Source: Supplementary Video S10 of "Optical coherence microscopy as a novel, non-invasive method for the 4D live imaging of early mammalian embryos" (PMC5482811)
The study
The authors build an optical coherence microscope (OCM), which forms 3D images from back-scattered infrared light without labels, and test it on living mouse and pig oocytes and embryos.

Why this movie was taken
To test OCM for following pronuclei (PN) over time. One mouse zygote (F1 C57BL/6 x CBA females mated with F1 males), no drug treatment mentioned, no dyes. Recordings began soon after fertilisation. In OCM, cytoplasm is bright and speckled, nuclei are darker, nucleoli blackish. Panels: a, bright field; b-d, time-averaged OCM slices in XY, XZ and YZ; e, 3D view of automatic segmentation, with insets (female PN pink, male PN blue); f-k, OCM minimum projections over 15 µm that follow the male (f, h, j) and female (g, i, k) PN in XY, XZ and YZ. 3D datasets every 30 s for about 2.5 h; each image averages several datasets, so fast motion may blur. A frame number is printed. Scale bar 30 µm.

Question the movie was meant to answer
What can be seen of the male and female pronuclei during the recording, and do their size, shape or position change?

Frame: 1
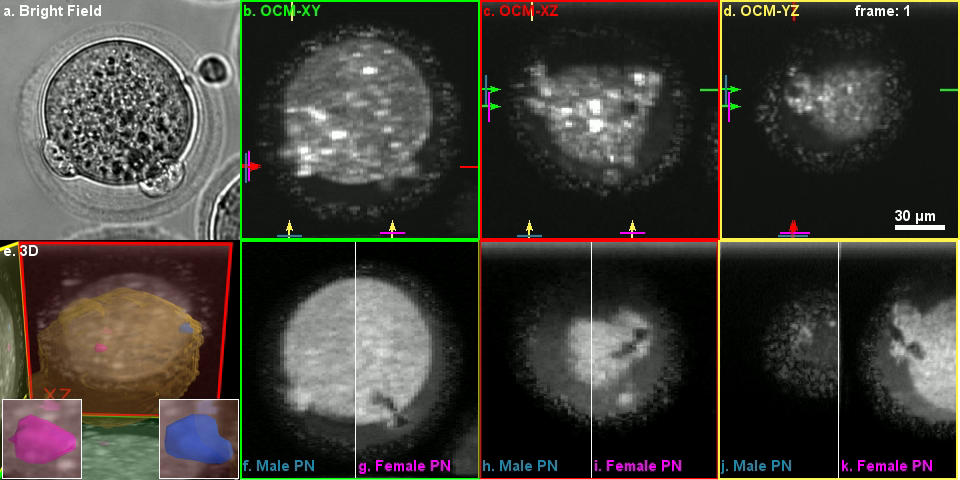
This is a one-cell mouse embryo, a granular egg about 90 µm across inside its zona pellucida. Fertilisation makes the egg complete meiosis II and expel a second polar body. The maternal chromosomes left behind form the female pronucleus near that site, while the sperm chromatin swaps protamines for histones, decondenses and forms the male pronucleus near the entry point. From other work, each then builds an envelope, imports protein, swells, assembles nucleolus precursor bodies and is moved inward by the actin and microtubule cytoskeleton. The recording asks how much of that growth, rounding and migration can be followed without labels, using only the weaker back-scatter of nucleoplasm compared with cytoplasm.

The zygote is at the very start of this process. Two small bodies bulge from its surface in bright field. The female track lies beside the larger, probably the second polar body, and the male track lies near the other, which could be a fertilization cone or the first polar body. The female region is a narrow, irregular dark streak at the cortex, not a round nucleus, and part of it may belong to the polar body. No distinct male pronucleus stands out from the cytoplasm. Both segmented volumes are tiny, angular and far apart, so the pronuclei are probably only just forming.

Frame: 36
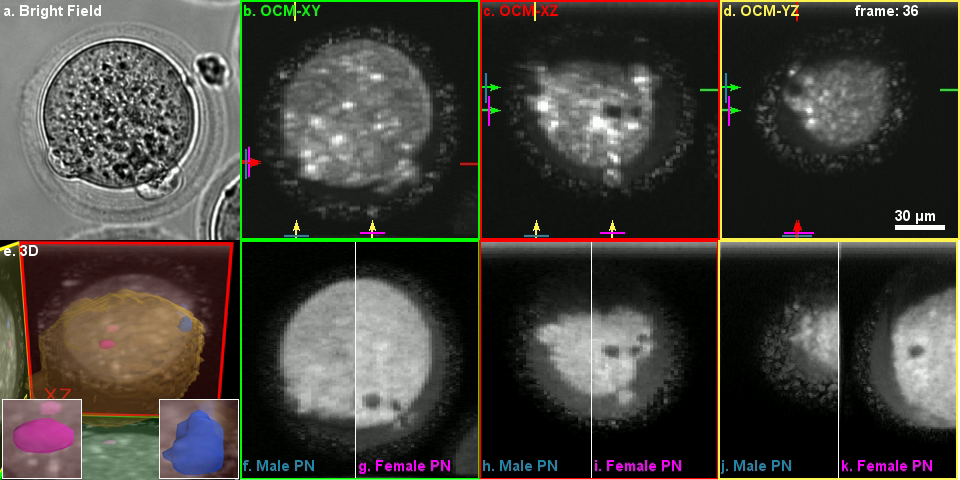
The egg is separating its maternal chromosomes from the second polar body and packaging them into a female pronucleus. At the inner end of the dark streak, chromatin gathers into a round, darkening body of about 8–9 µm, while the rest of the streak breaks into smaller dark spots that stay beside the polar body. The streak is probably the meiosis II spindle remnant, which excludes the granules that scatter light; in other mouse zygotes this remnant holds the maternal chromatin away from the surface, so the female pronucleus starts deeper than the male (PMC7864974). The inner body itself drifts only about 4–5 µm away from the polar body, and its segmented volume becomes a smooth ellipsoid. That fits an envelope closing around decondensing chromatin and importing protein.

The male side lags: only a dark pocket edged by bright granules lies at the cortex, and its segmented outline remains irregular. The small bulge over it still protrudes, but the boundary between its contents and the egg interior blurs at the very end of the interval. That favours a fertilization cone, continuous with the egg, over a polar body.

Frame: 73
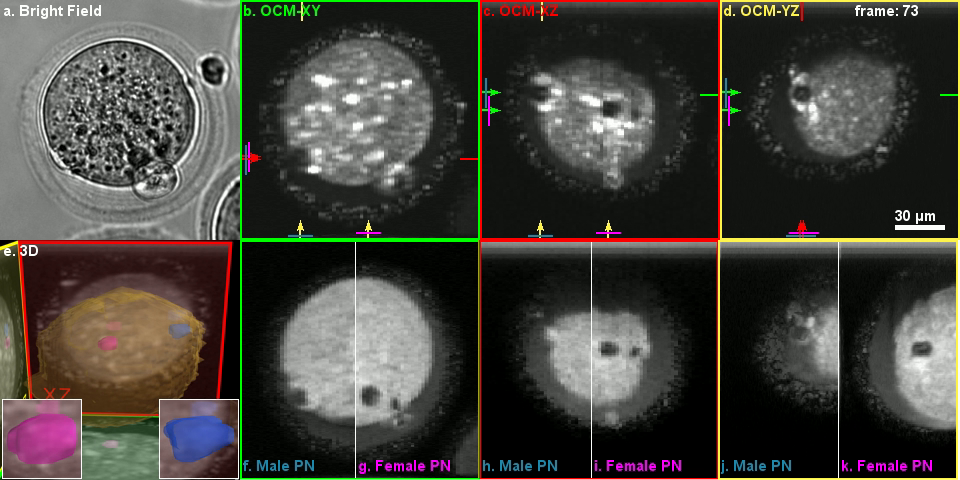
The fertilization cone flattens and the male pronucleus appears beneath it, so the zygote holds two separate parental nuclei. The bulge loses its protruding outline quickly, within about the first 3 min, and leaves a thin lens-shaped cap that is still in place at the end. The dark cortical pocket below becomes a compact round body of roughly 9 µm, bordered by bright granules in the YZ section. From other work in mouse zygotes, the male pronucleus assembles inside the cone and the flattening cone carries it inward (PMC7864974). The order here fits that, and the nucleus shifts inward by a few micrometres.

The female pronucleus is larger than before, about 12 µm along its longest axis, and also moves about 4 µm farther from the polar body. Dark spots persist beside the polar body, so they are not part of this nucleus. In YZ both pronuclei show a dark rim around a greyer centre. That centre scatters more light than nucleoplasm, so it is probably chromatin not yet dispersed or cytoplasm enclosed as the envelope closed, and not a nucleolus, which should be blackish. The pronuclei remain well apart, and their blocky segmented outlines say little about true shape.

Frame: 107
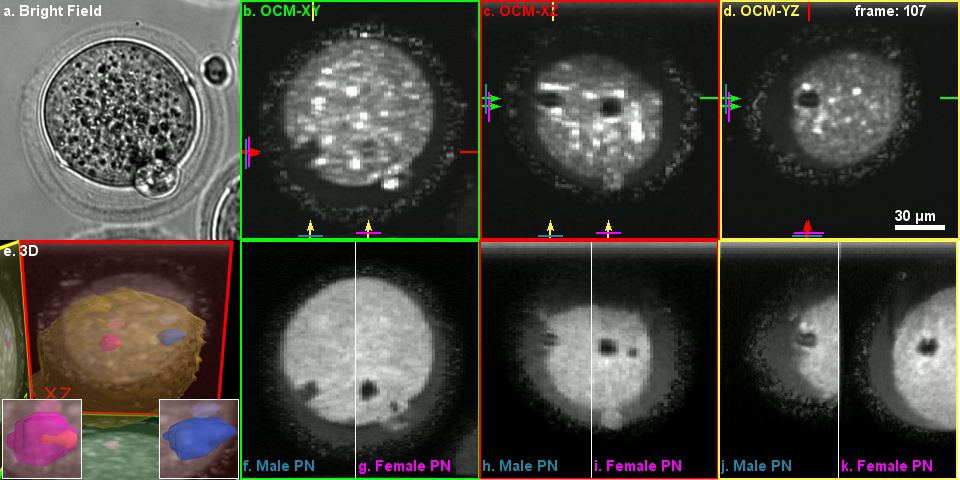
The male pronucleus is moving away from the cortex while the last of the fertilization cone still sits behind it. It travels roughly 8–9 µm inward, gradually and a little faster toward the end, and cytoplasm closes in on both sides, so what was a notch at the egg's edge becomes a dark body largely enclosed by granules. The lens-shaped cap in the surface persists and narrows. At about 0.5 µm/min this is much closer to the early, cone- and actin-dependent phase measured in other mouse zygotes (about 0.4 µm/min over the first half hour) than to the later dynein phase (below about 0.05 µm/min; PMC7864974). Cone flattening and cortical actin are therefore the likelier drivers, though the movie shows no filaments.

The male pronucleus grows little beyond about 10 µm; at the end it looks longer because a tail still joins it to the cortex. Its centre stays greyer than its rim. The female hardly changes in size and drifts nearly 4 µm inward, so the male does most of the work in narrowing the gap from about 43 to 35 µm. The software begins to segment a small inner object at the female's edge, a possible nucleolus precursor body, but it comes and goes.

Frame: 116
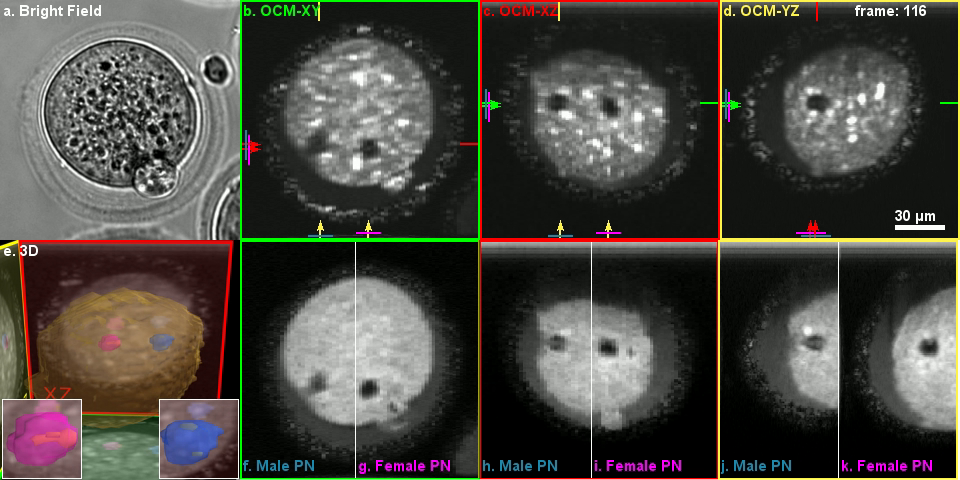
The male pronucleus breaks away from the cortex in a short burst, and the egg surface closes behind it. It travels about 6–7 µm into the egg in under 5 min, nearly as far as over the whole previous interval, and time averaging may spread out a jump that was faster still. In bright field the lens-shaped remnant of the fertilization cone shrinks to a point at the same time, and the egg outline there becomes smoothly round. Cytoplasm now separates the nucleus from the surface, and its dark tail retracts in step.

The coincidence fits what was found in other mouse zygotes: a ring of actin nucleators at the base of the cone contracts, and the male pronucleus detaches and is launched inward only when that ring closes behind it (PMC7864974). Here the surface change is seen, but the ring and the actin are not.

The female pronucleus hardly moves or grows, so the male alone narrows the gap, from about 35 to 30 µm. The female's inner object is segmented in nearly every frame of this interval, which favours a nucleolus precursor body, though its changing outline leaves this uncertain.

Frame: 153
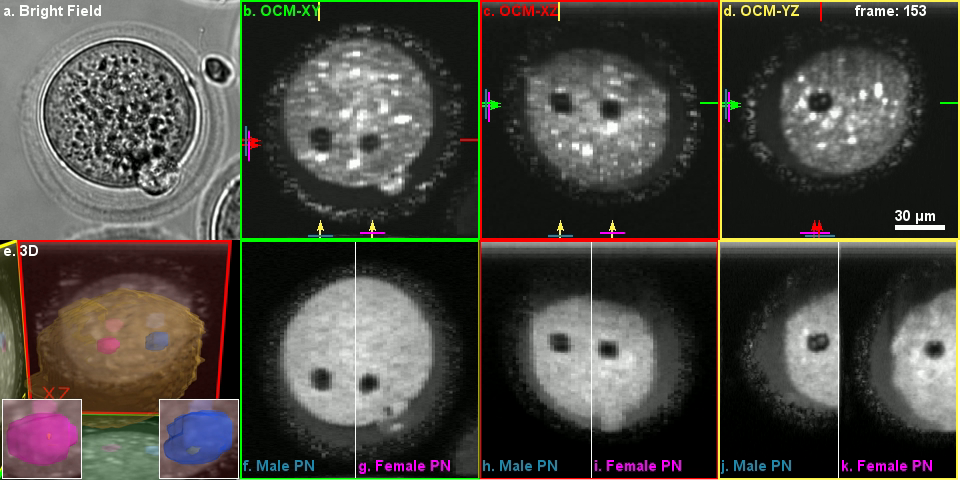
The male pronucleus ends its inward burst and settles beneath the cortex, filling out as a nucleus. It covers another 2 µm or so in the first few minutes while sharpening from a grey smudge into a dark, rounded body surrounded by granules, then stays put. Slower motion would reduce blur from averaging, but its growth to about 14 µm along its longest axis, now wider than the female, fits continued protein import and chromatin decondensation. Its centre remains greyer than its dark rim, and toward the end this pale material separates into two spots. It scatters too strongly to be nucleolus; condensed chromatin still dispersing, or cytoplasm trapped as the nucleus was assembled, are likelier.

The female drifts about 3 µm farther from the polar body at roughly constant size. The gap between pronuclei stays near 30 µm, so convergence has paused. The female's segmented inner object vanishes early and then returns only briefly and small, so it is weak evidence for a nucleolus precursor body.

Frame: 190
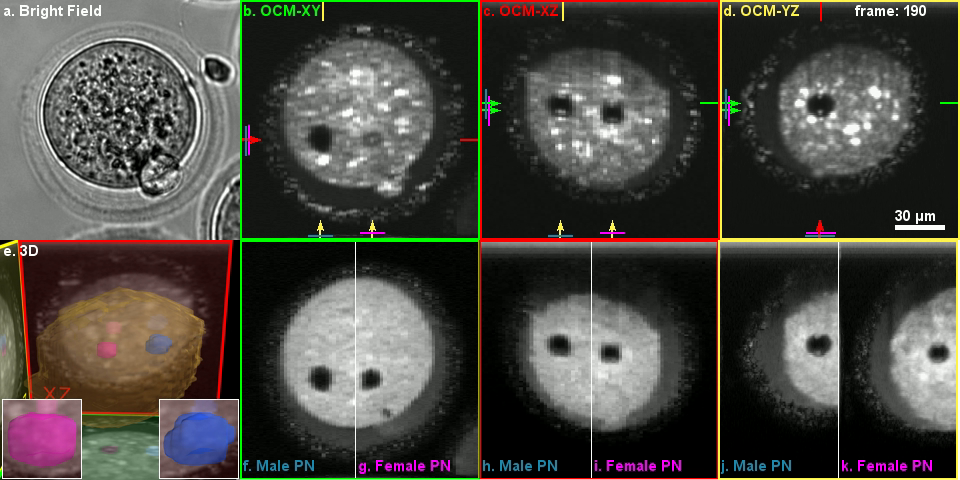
The male pronucleus stays put and its interior becomes uniform. The two pale spots inside it persist through the first part of the interval, then fade together within about 4 min, a little past the midpoint, leaving an evenly dark body about 15 µm along its longest axis. The gap in its segmented surface closes at about the same time. The pale material was probably chromatin that finished dispersing, or trapped cytoplasm squeezed out as imported protein swelled the nucleoplasm; the movie cannot separate these. From now on single YZ sections show two small bright spots at the nucleus's upper and lower poles, in line with the light beam. They are probably reflections from the envelope where it faces the beam, so the shallow notches they make need not be folds.

The female pronucleus rounds and enlarges slightly, to roughly 12–13 µm, and drifts about 3 µm, farther from the polar body and deeper. Its fading in the shared XY section reflects its different depth, since its own projections stay dark. The female's inner object appears only briefly, so neither pronucleus shows a convincing nucleolus. Their separation remains near 30 µm: growth and remodelling now outpace migration.

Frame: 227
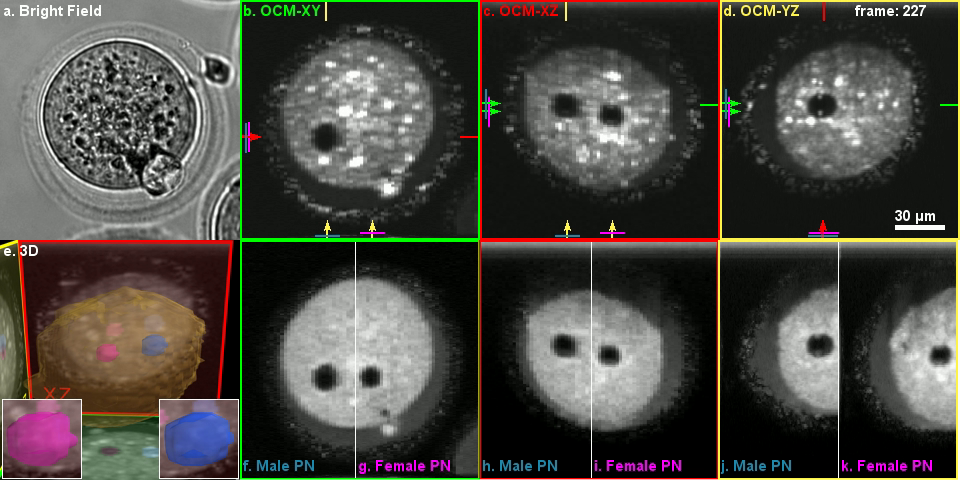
The male pronucleus starts moving inward again, ending the pause in convergence. It holds its place for roughly the first third of the interval, then travels about 3 µm toward the female at a fairly steady pace. It covers less ground per minute than in its earlier burst and begins well clear of the cortex, so a push from a flattening fertilization cone is unlikely. In other mouse zygotes dynein and microtubules draw pronuclei through the central cytoplasm, though more slowly than the 0.2 µm/min or so seen here (PMC7864974), and this study reports that nocodazole inhibits pronuclei from moving together. Microtubule transport is therefore probable, although no filament system is visible.

The female pronucleus shifts only a micrometre or two, so the centre-to-centre gap falls from about 31 to 28 µm mainly through the male. The male's dark profile also widens, to about 16 µm, and the female's slightly, to about 13 µm, consistent with continued protein import. The male keeps its bright polar spots in YZ but is otherwise evenly dark and more rounded. Neither pronucleus shows a clearly separate nucleolus yet.

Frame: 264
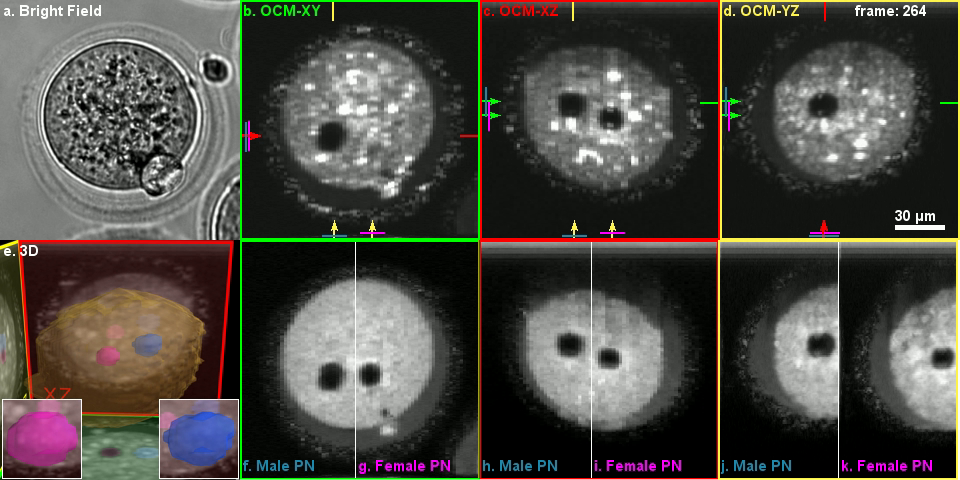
The male pronucleus keeps travelling toward the female at a steady, slow pace, with no burst. It covers about 3 µm, much as in the previous interval, through cytoplasm well away from the cortex. That sustained motion supports transport along microtubules over a push from the cortex, although cytoplasmic actin flow could contribute and neither filament system is visible.

The female pronucleus shifts only about 2 µm, mainly in depth and slightly away from the male's level, so it does little to close the gap. Their separation still falls from about 28 to 25 µm.

Protein import probably continues to inflate both nuclei: the male is now roughly 17 µm along its longest axis and the female about 14 µm. In the YZ section the male's two bright polar spots persist to the end, so the notches they make show no sign of a fold opening out. Neither pronucleus yet shows a separable nucleolus, and they remain well apart.

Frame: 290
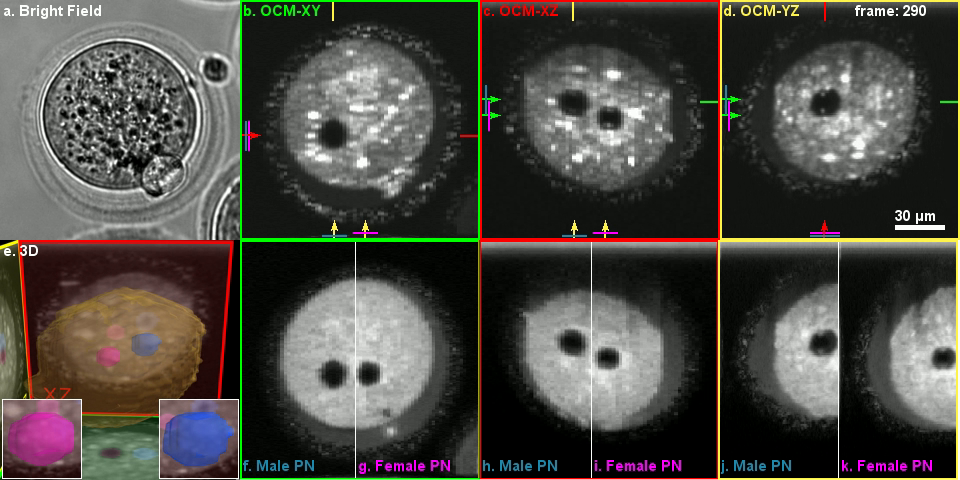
Both pronuclei now edge toward each other, so convergence is shared and no longer mainly the male's. The male advances another micrometre or so across the egg and rises slightly in depth, about 2 µm in all; the female stays put for about the first half, then shifts roughly 1 µm toward the male. Their separation falls from about 25 to 23 µm, at much the same slow pace as before, leaving perhaps 9 µm of cytoplasm between their envelopes. In other mouse zygotes both pronuclei travel inward with the microtubule network (PMC7864974), and the same transport probably acts on both here. Granules line up in a diagonal row late in the interval, so cytoplasmic flow could also contribute, though averaging could produce the same pattern.

Growth has slowed: the male stays near 17 µm along its longest axis and the female near 14 µm. The male's interior is evenly dark apart from the two bright spots at its poles, and a slightly greyer crescent along one side in the projection. Nothing stands out as a nucleolus precursor body in either nucleus.

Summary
After fertilisation, the egg packages maternal and paternal chromatin into separate pronuclei, which swell by protein import and move inward. Times assume 30 s per frame. At the start, a dark streak, probably the meiotic spindle remnant, joined the egg to the polar body. By 18 min (frame 36) its inner end had rounded into a female pronucleus inside the egg. The sperm-side bulge, probably a fertilization cone, flattened at about 18–21 min but left a thin cap in the surface, and the male pronucleus had appeared beneath it by 36 min (frame 73). The male moved inward, then broke away from the cortex at about 53–58 min (frames 107–116), just as the cap closed and the egg outline became round. It settled by about 62 min and kept enlarging, and a pale centre inside it disappeared by 87 min (frame 174). From about 100 min it advanced slowly until the end at 145 min (frame 290), joined late by a small approach of the female. Separation fell to about 23 µm without contact. Cone flattening and actin probably drove the early move, and microtubules the later one, but no filaments were seen.

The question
The movie answers it clearly for position and size, and partly for shape and internal structure. Both pronuclei move inward and converge, from about 43 µm apart at frame 73 to 29 at 153, 28 at 227 and 23 at 290. Between frames 73 and 290 the male is displaced by about 25 µm and the female by about 14 µm, much of hers away from the polar body and not toward the male. The female forms first and grows in mean width from about 10 to 13 µm between frames 73 and 290. The male grows from about 9 to 15 µm (17 along its longest axis), overtaking her by about frame 120. Both round up from irregular cortical patches. The notches seen in YZ lie at the poles that face the light beam and are probably reflections from the envelope, not folds. Blocky segmentation and averaging limit shape measurement. No nucleolus is convincingly resolved, and the movie cannot establish when either envelope forms.

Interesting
The male surged at roughly 1.5 µm/min, a minimum given the averaging, paused for over half an hour, then moved at about 0.2 µm/min. The surge coincided with the last of the cone vanishing from the surface, which fits the launch by actin behind the closing cone described in other mouse zygotes (PMC7864974). I am confident of the timing and the speed change, but not of the cause. Unaveraged imaging with actin and microtubule reporters, plus acute cytochalasin or dynein inhibition, would test it.

Each pronucleus began as a dark rim around a greyer centre and later became evenly dark, the female first and the male at about 84–87 min. This could be condensed chromatin dispersing, or cytoplasm trapped at assembly being expelled. The change is clear, the identity of the pale material is not. Lamin, membrane and histone markers would separate these.

The later convergence was faster than the slow phase reported elsewhere (about 0.01–0.05 µm/min, PMC7864974), although it began well away from the cortex. Microtubule transport, cytoplasmic flow or both could explain it; this study reports that nocodazole inhibits pronuclei from moving together, which favours microtubules. Confidence is low to moderate, from one zygote. Granule tracking and EB3 imaging would distinguish them.

